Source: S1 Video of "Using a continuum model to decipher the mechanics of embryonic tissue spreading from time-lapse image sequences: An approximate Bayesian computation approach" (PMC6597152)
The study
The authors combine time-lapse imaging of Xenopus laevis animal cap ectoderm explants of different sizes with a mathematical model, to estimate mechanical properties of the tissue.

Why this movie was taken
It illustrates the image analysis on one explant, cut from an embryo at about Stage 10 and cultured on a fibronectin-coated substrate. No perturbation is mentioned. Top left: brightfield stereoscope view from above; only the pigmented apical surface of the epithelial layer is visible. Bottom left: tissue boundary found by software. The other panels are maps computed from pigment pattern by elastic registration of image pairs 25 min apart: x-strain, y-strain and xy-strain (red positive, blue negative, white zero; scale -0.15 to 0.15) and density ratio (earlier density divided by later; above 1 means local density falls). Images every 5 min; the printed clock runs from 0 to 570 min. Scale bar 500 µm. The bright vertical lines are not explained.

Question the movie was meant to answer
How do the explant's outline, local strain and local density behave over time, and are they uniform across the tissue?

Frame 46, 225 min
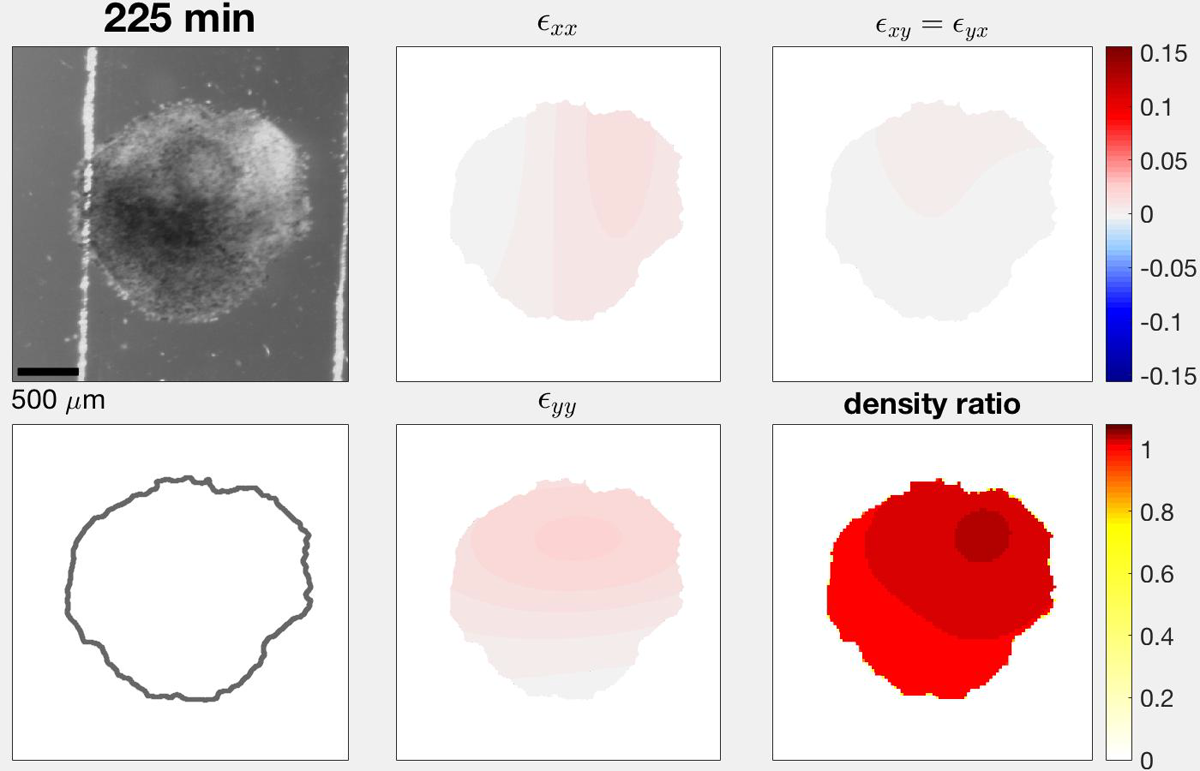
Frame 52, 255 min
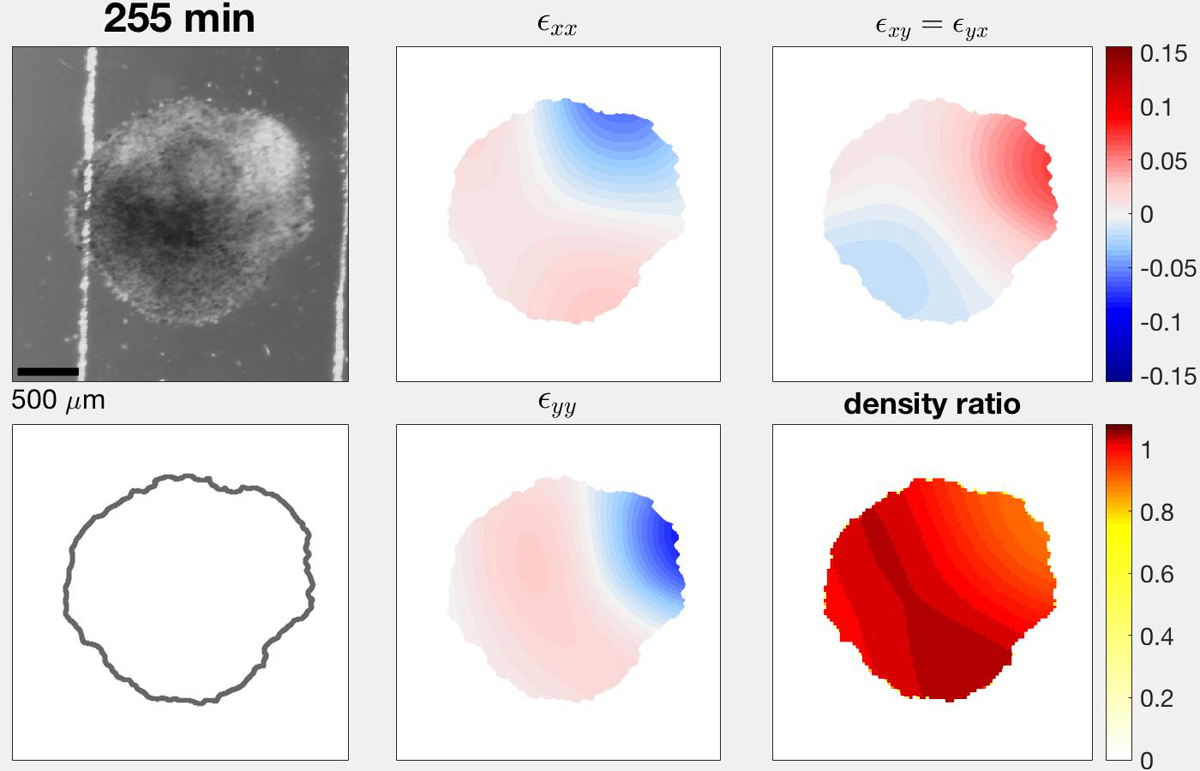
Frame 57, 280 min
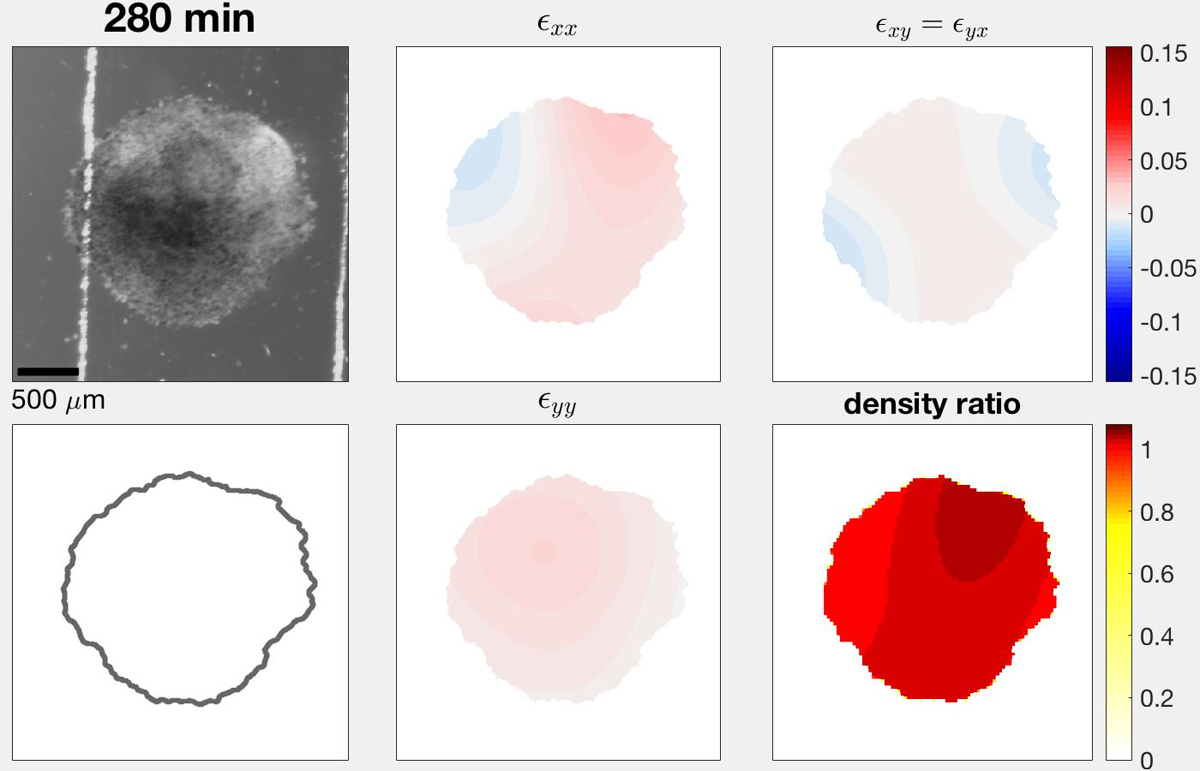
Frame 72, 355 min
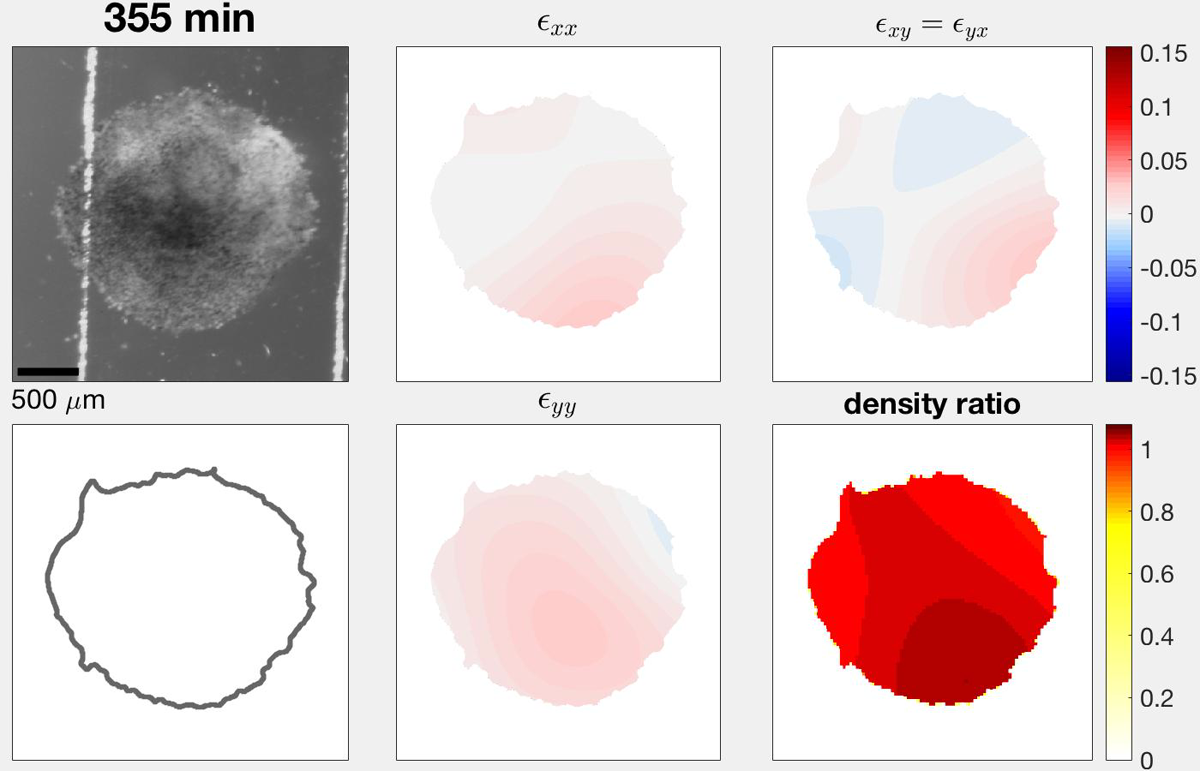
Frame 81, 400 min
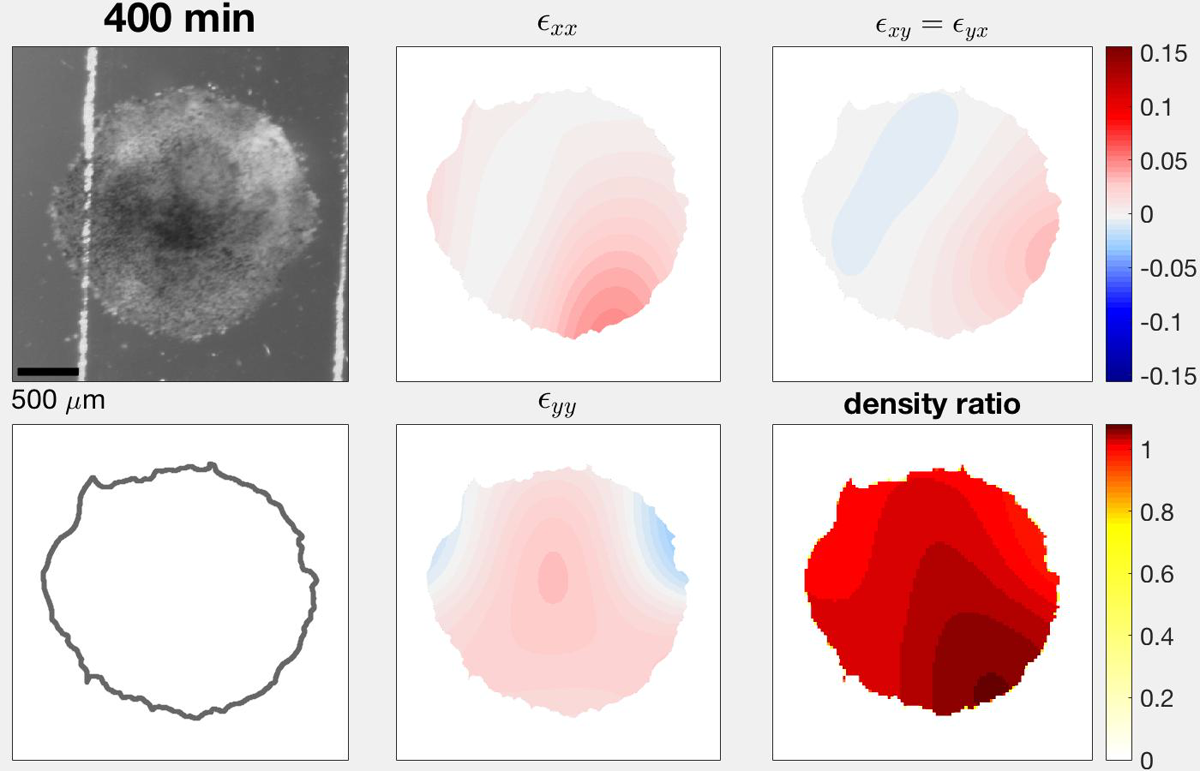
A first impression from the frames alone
One margin sector repeatedly creeps out and snaps back. Seen: this edge draws in by about 20-55 µm within 5-15 min at 190-195, 210-215, 265-280, 300-310, 345-350, 375-380, 400-405 and 505-515 min, and re-advances between slips. The rest of the explant keeps spreading and fixed dish marks do not move. Spots of material stay at the old edge after the 265-280 min retreat. This sector also stretched and lost density fastest early on, so the strongest early leader is the part that later fails. Inference: stick-slip adhesion failure under epithelial tension, perhaps where few deep cells remain beneath an over-thinned epithelium. Pulsed actomyosin contraction is the main alternative. Smooth viscous or elastic spreading would not by itself predict such steps.

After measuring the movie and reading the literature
Spreading frog tissue edge repeatedly snaps back
In one piece of frog embryo skin spreading on a coated dish, one pale stretch of edge crept out and sprang back by tens of micrometres eight clear times (and once weakly), while the other parts of the edge that could be measured advanced without such steps.

What cannot be tested here comes first: there is no traction, myosin, side view or faster imaging, so the cause of the slips is inferred.

Animal cap ectoderm spreading on fibronectin is usually modelled as smooth. In this explant the pale upper-right margin is not. Kymographs show slow advance and abrupt drops. All eight listed episodes are present, and a ninth, weak one follows. A 10 µm threshold on pigment flow catches seven of the eight in this sector and none elsewhere, though one of the seven comparison sectors lies on a scratch and is insensitive. Dish marks hardly move. The reader's observation is right in place, time and approximate size.

In nine of nine episodes the rim was moving outward just before onset. Inward motion is largest at the free edge, 13-36 µm per step, and fades over some hundreds of micrometres; the opposite side keeps spreading. In the three episodes checked by eye, spots remain on the dish at the old edge, and tissue later reaches them again. This favours local loss of hold and recoil of a tensed sheet. Against it: two episodes last 10-15 min, inner tissue is sometimes slightly outward, and some spots stood ahead of the edge before the first slip. Pulsed contraction is therefore less likely but not excluded. Whether cells release from fibronectin or the epithelium leaves its deep cells behind is unresolved, and the reader's shortage of deep cells is untested. One episode, the largest, coincides with a lighting step; Explant D shows a similar step with no slip.

The sector led early (26.5 µm/h) and was slowest late (10 µm/h); that is a correlation in one explant.

Among four other explants, one (A, small) recoils once and clearly, with material left behind; none cycles. On this same explant with overlays the detector finds five of eight, so small slips elsewhere may be missed. Recoil in small A and not in large D does not follow the paper's trend of weaker adhesion in larger explants.

The paper plots a small area dip at the largest event, but the passages read do not describe it. The nearest paper opened, PMC11360141, mentions Xenopus mesendoderm explants that tend to snap back and excludes them; PMC11285874 reports cyclic edge detachment in confined aggregates. What remains new is a measured series of local recoils in ectoderm with no perturbation described, in one explant. It is a real, new case of a known kind.

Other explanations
1. Pulsed actomyosin contraction as direct cause (17%). For: repetition, 10-15 min episodes. Against: largest motion at the free edge, no consistent outward pull of inner tissue, onset from an advancing rim, spots left behind. Not excluded without myosin data.
2. Epithelium pulling off its own marginal deep cells rather than cells releasing from fibronectin: a form of the best reading that cannot be separated in a top view.
3. Curling or lifting of the freed edge: probably contributes (bright rounded rim), but pigment hundreds of µm inside also moves.
4. Drift, focus, duplicate frames or outline error (<2%): marks fixed, no duplicates, tissue texture itself moves, second rendering agrees in 5 of 8.
5. Outside disturbance: one of nine episodes coincides with a lighting step. Explant D's kymographs show a brightness step at the same frame and no slip. At most a trigger for one episode; about 5%.

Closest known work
PMC11360141 (opened by keyword), nearest: Xenopus mesendoderm explants on fibronectin. Methods exclude explants with 'a great deal of slippage (tendency to snap back)', and the paper models retraction after adhesion-blocking antibody (experiment cited to Davidson 2002, not opened). Same: a Xenopus cell sheet on fibronectin snaps back, linked to adhesion. Left as new: ectoderm, no perturbation described, one sector, eight or nine measured cycles.
PMC11285874 (opened by keyword): aggregates on micropatterns show cyclic edge expansion, retraction and detachment. Differs: imposed adhesive boundary, zone about 15 µm wide, single-cell scale.
PMC6597152 (source, opened): continuum spreading model with constant adhesion and edge force; no recoil account found.
Cited within PMC11285874, not opened: Douezan 2012 (dewetting of cellular monolayers), Perez-Gonzalez 2019 (active wetting). Five searches found no report of repeated local recoil in ectoderm explants; they cover titles and abstracts of open papers only.

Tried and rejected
Drift, duplicated frames, outline error. Recoil as a general feature of large explants: not supported, absent in D and C at a sensitivity of 5 of 8. Contraction centre: no consistent outward inner motion, but not excluded. Return to exactly the same line on the dish was seen by eye for some spots and not measured, so that claim was dropped. Strain colours were not read numerically; by eye the blue upper-right patches at clock 255-260 fall where the 25-min pairs span the 265-280 min slip. Detector hits in Explant A at frames 93 and 103 were not confirmed by eye and are not counted.

